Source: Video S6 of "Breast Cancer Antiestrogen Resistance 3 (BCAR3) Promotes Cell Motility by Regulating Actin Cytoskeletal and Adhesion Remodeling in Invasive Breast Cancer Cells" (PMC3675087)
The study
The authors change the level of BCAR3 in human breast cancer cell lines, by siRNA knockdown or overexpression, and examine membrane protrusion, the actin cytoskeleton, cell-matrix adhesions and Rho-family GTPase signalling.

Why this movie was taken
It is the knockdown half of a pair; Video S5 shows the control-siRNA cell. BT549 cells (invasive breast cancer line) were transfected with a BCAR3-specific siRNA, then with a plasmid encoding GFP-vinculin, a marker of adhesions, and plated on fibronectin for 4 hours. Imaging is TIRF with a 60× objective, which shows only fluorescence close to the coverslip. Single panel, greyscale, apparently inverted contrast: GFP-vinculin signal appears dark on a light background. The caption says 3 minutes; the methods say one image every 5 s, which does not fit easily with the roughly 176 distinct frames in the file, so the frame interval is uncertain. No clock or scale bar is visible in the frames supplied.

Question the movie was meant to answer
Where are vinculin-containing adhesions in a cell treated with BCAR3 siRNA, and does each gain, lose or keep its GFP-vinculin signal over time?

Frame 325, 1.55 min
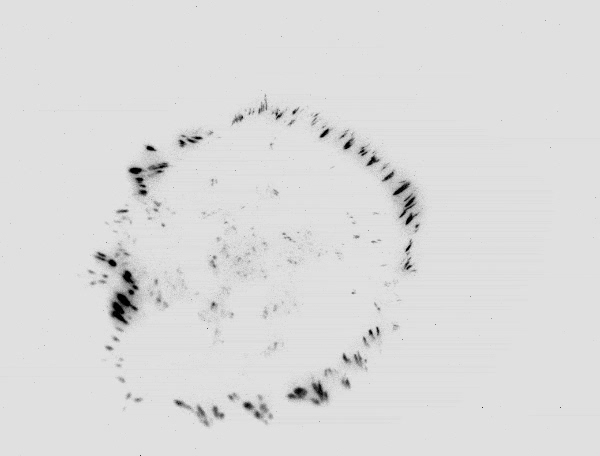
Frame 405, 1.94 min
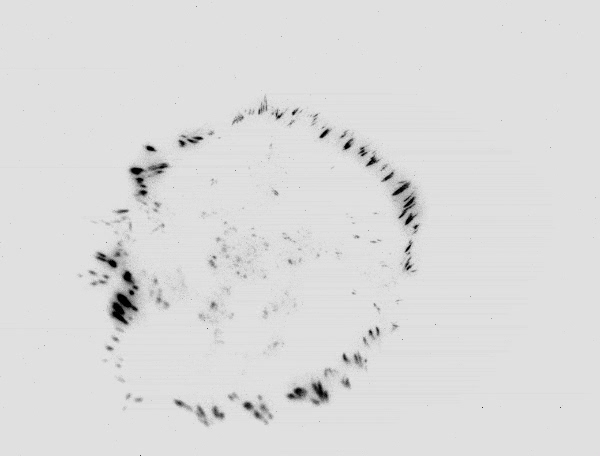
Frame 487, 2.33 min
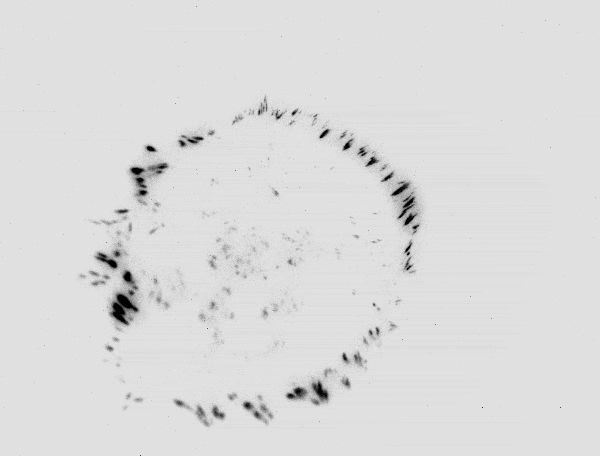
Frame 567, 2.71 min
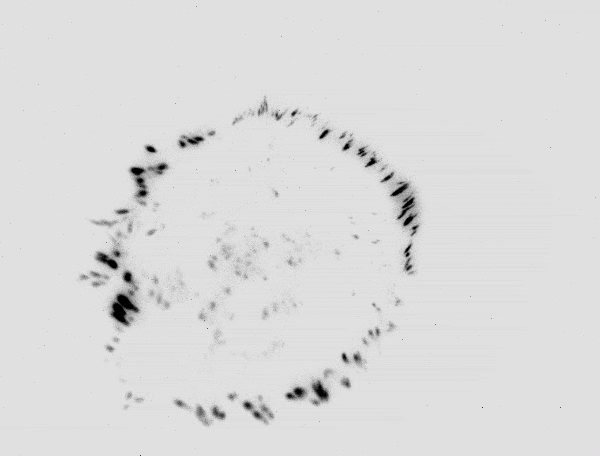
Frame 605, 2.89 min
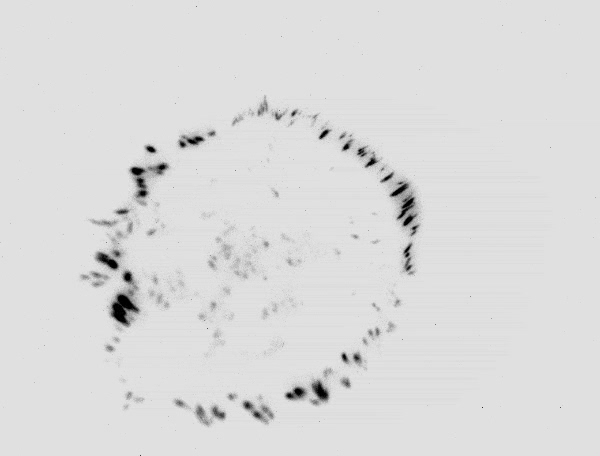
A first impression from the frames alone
An interior adhesion appears to travel outward, toward the cell edge, along its own axis. Seen: a compact spot at about 1.6-1.8 min becomes an oblique streak by about 1.9-2.2 min. By about 2.5 min the remaining compact mark lies clearly closer to the edge than the original spot, then stays there to the end. The outer end appears to gain vinculin while the inner end loses it. Earlier notes described this only as elongation followed by shortening. Known: adhesions under actomyosin pull usually slide or grow inward at their cell-centre end. Inference: this contact may be treadmilling outward, with recruitment at its outer end and release at its inner end. It could be pulled toward the notch by a bundle anchored there, or a new contact may have replaced a dissolving neighbour. The upper-rim plaques move the opposite way in the same period.

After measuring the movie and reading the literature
New contact shifts outward beside a fading one
In one cell with reduced BCAR3, a small inner attachment spot stayed in place and faded while a faint new contact appeared beside it, brightened, and ended up about two micrometres closer to a large group of attachments on the cell's left side.

What cannot be settled comes first. Whether the new contact moved continuously or was built at successive fixed sites was tested, and the result is a tie: an asymmetric moving patch and three fixed patches fit equally well (BIC 611 and 614), four fixed patches fit better (534), and a symmetric moving patch fits worse (829). Cause cannot be tested at all, because the movie has vinculin only. And this is one event in one cell.

What is seen is clear, and differs from the first reader's account. The compact interior spot does not travel: during the claimed window it stays at 12.1-12.5 px along the axis and fades from 42.7 to 12.6 units. A separate faint patch appears about 5 px away while the spot is still bright, and a weak bridge makes the two look like one streak. The patch brightens about 5.8-fold, and its outer end goes from 20.8 to 29.8 px. Its inner end stays fixed until about frame 397 and then follows. A plain swap between two fixed spots is rejected (BIC 1118). Fixed hot pixels and neighbours rule out drift.

'Outward' is only partly right. The patch closes 2-3 px of a 43 px gap to the rim, and its axis lies 50 degrees from radial. It points near the upper notch cluster, as do 5 of 12 nearby moving contacts within 30 degrees, but other notch targets do as well, so no anchor is identified. A neighbouring new contact also shifts about 9 px toward the notch in overlapping frames, yet in its case this is not outward. A pull along a local bundle is a conjecture, and the paper's report that most knockdown stress fibres are attached at a single adhesion does not help it.

Such motion is uncommon here: 2 of 195 interior tracks move outward in a straight line, this one included, and 0 of 115 peripheral tracks move outward, while 33 move inward. No equivalent was found in the one control movie. Nothing links the event to BCAR3.

The source paper's Fig 4B shows this region, with streak and final contact visible and unmarked; its text scores intensity only. Figs 3 and 7 are fixed cells. Fig 4B also suggests the movie spans about 14 min, making the main shift roughly 2 um in 3 min if the inferred pixel size holds.

The nearest opened paper, PMC4072770, reports micron-scale shifts and the same inability to tell sliding from treadmilling; PMC8610420 shows replacement along a line. What is left as new is one example with an unusual direction: a new case of a known kind, of low interest.

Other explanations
1. Sequential assembly at fixed, closely spaced sites, about 40%. For: three fixed patches BIC 614, equal to asymmetric movement (611) and better than symmetric movement (829); four fixed reach 534. Against: smooth-looking advance of the peak, 17.4 -> 26.7 px; a flexible set of fixed patches can mimic a changing shape.
2. Continuous shift of the new contact, by one-end assembly with loss at the other, or by sliding, about 40%. For: both ends advance and the outer peak moves steadily. Against: symmetric moving patch loses on BIC.
3. The original contact itself treadmilled (the reader's version), about 10%. For: shared axis and weak bridge. Against: the old spot stays fixed and visible to frame 549 and later.
4. Simple swap of two fixed spots, about 3%. Against: BIC 1118, worst but one.
5. Membrane fold or edge ripple, about 5%. Against: compact, oriented, lasting end state.
6. Drift, focus, repeats, about 2%. Against: fixed hot pixel and neighbours.

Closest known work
Nearest: PMC4072770 (opened, passages): adhesion plaques shift several microns after Arp2/3 inhibition, authors cannot tell translocation from treadmilling, and such movement is called typical of assembly and disassembly. Same: micron-scale shift, same ambiguity. Differs: mature plaques, other perturbation, longer time. Left as new here: only one example of an interior new contact shifting partly edgeward beside a dissolving neighbour, n = 1.
PMC8610420 (opened, passages): fly stress fibres add adhesions at one end and lose old ones along the same line; the new ones are pulled slightly rearward, then stationary. Supports the sequential-site rival.
PMC3726642 (opened, passages): adhesions elongate along an actin-bundle template at about 0.15 um/min. Same axial growth, slower.
PMC6639384 (opened, passages): notes sliding adhesions in migrating and stationary cells.
PMC4714978 (opened, passages): ventral stress fibres align adhesions at both ends; supports a local pull only by analogy.
PMC3312244 (opened, passages): review, background.

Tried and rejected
My first claim that a moving patch fits best did not survive BIC and simulation and is withdrawn.
Survey (displacement >=3 px). Main: peripheral tracks 33 of 115 inward, 0 outward; interior 15 of 195 inward, 6 outward; straight outward 2, including this one. Control interior: 39 of 457 inward, 15 outward, 4 straight outward; six inspected lie on ring/rosette structures or are poor tracks, so rates are not compared between conditions. First main rim mask was contaminated by hot pixels and replaced.
Neighbour at (130,225): the first fit failed on adjacent peaks; direct peak reading supports movement to frame 491, after which its half-maximum width broadens and the centroid falls back (226.7 -> 225.5). Its net motion is inward relative to the cell centre (-2.6 px, a check, made with the faulty mask), so it supports local direction, not 'outward'.
NMF was uninformative alone (two components 95%). Contrast stretching did not give a reliable cell outline. Fig 4B times could not be matched to frames numerically because figure files are not in the sandbox; the match is by eye.

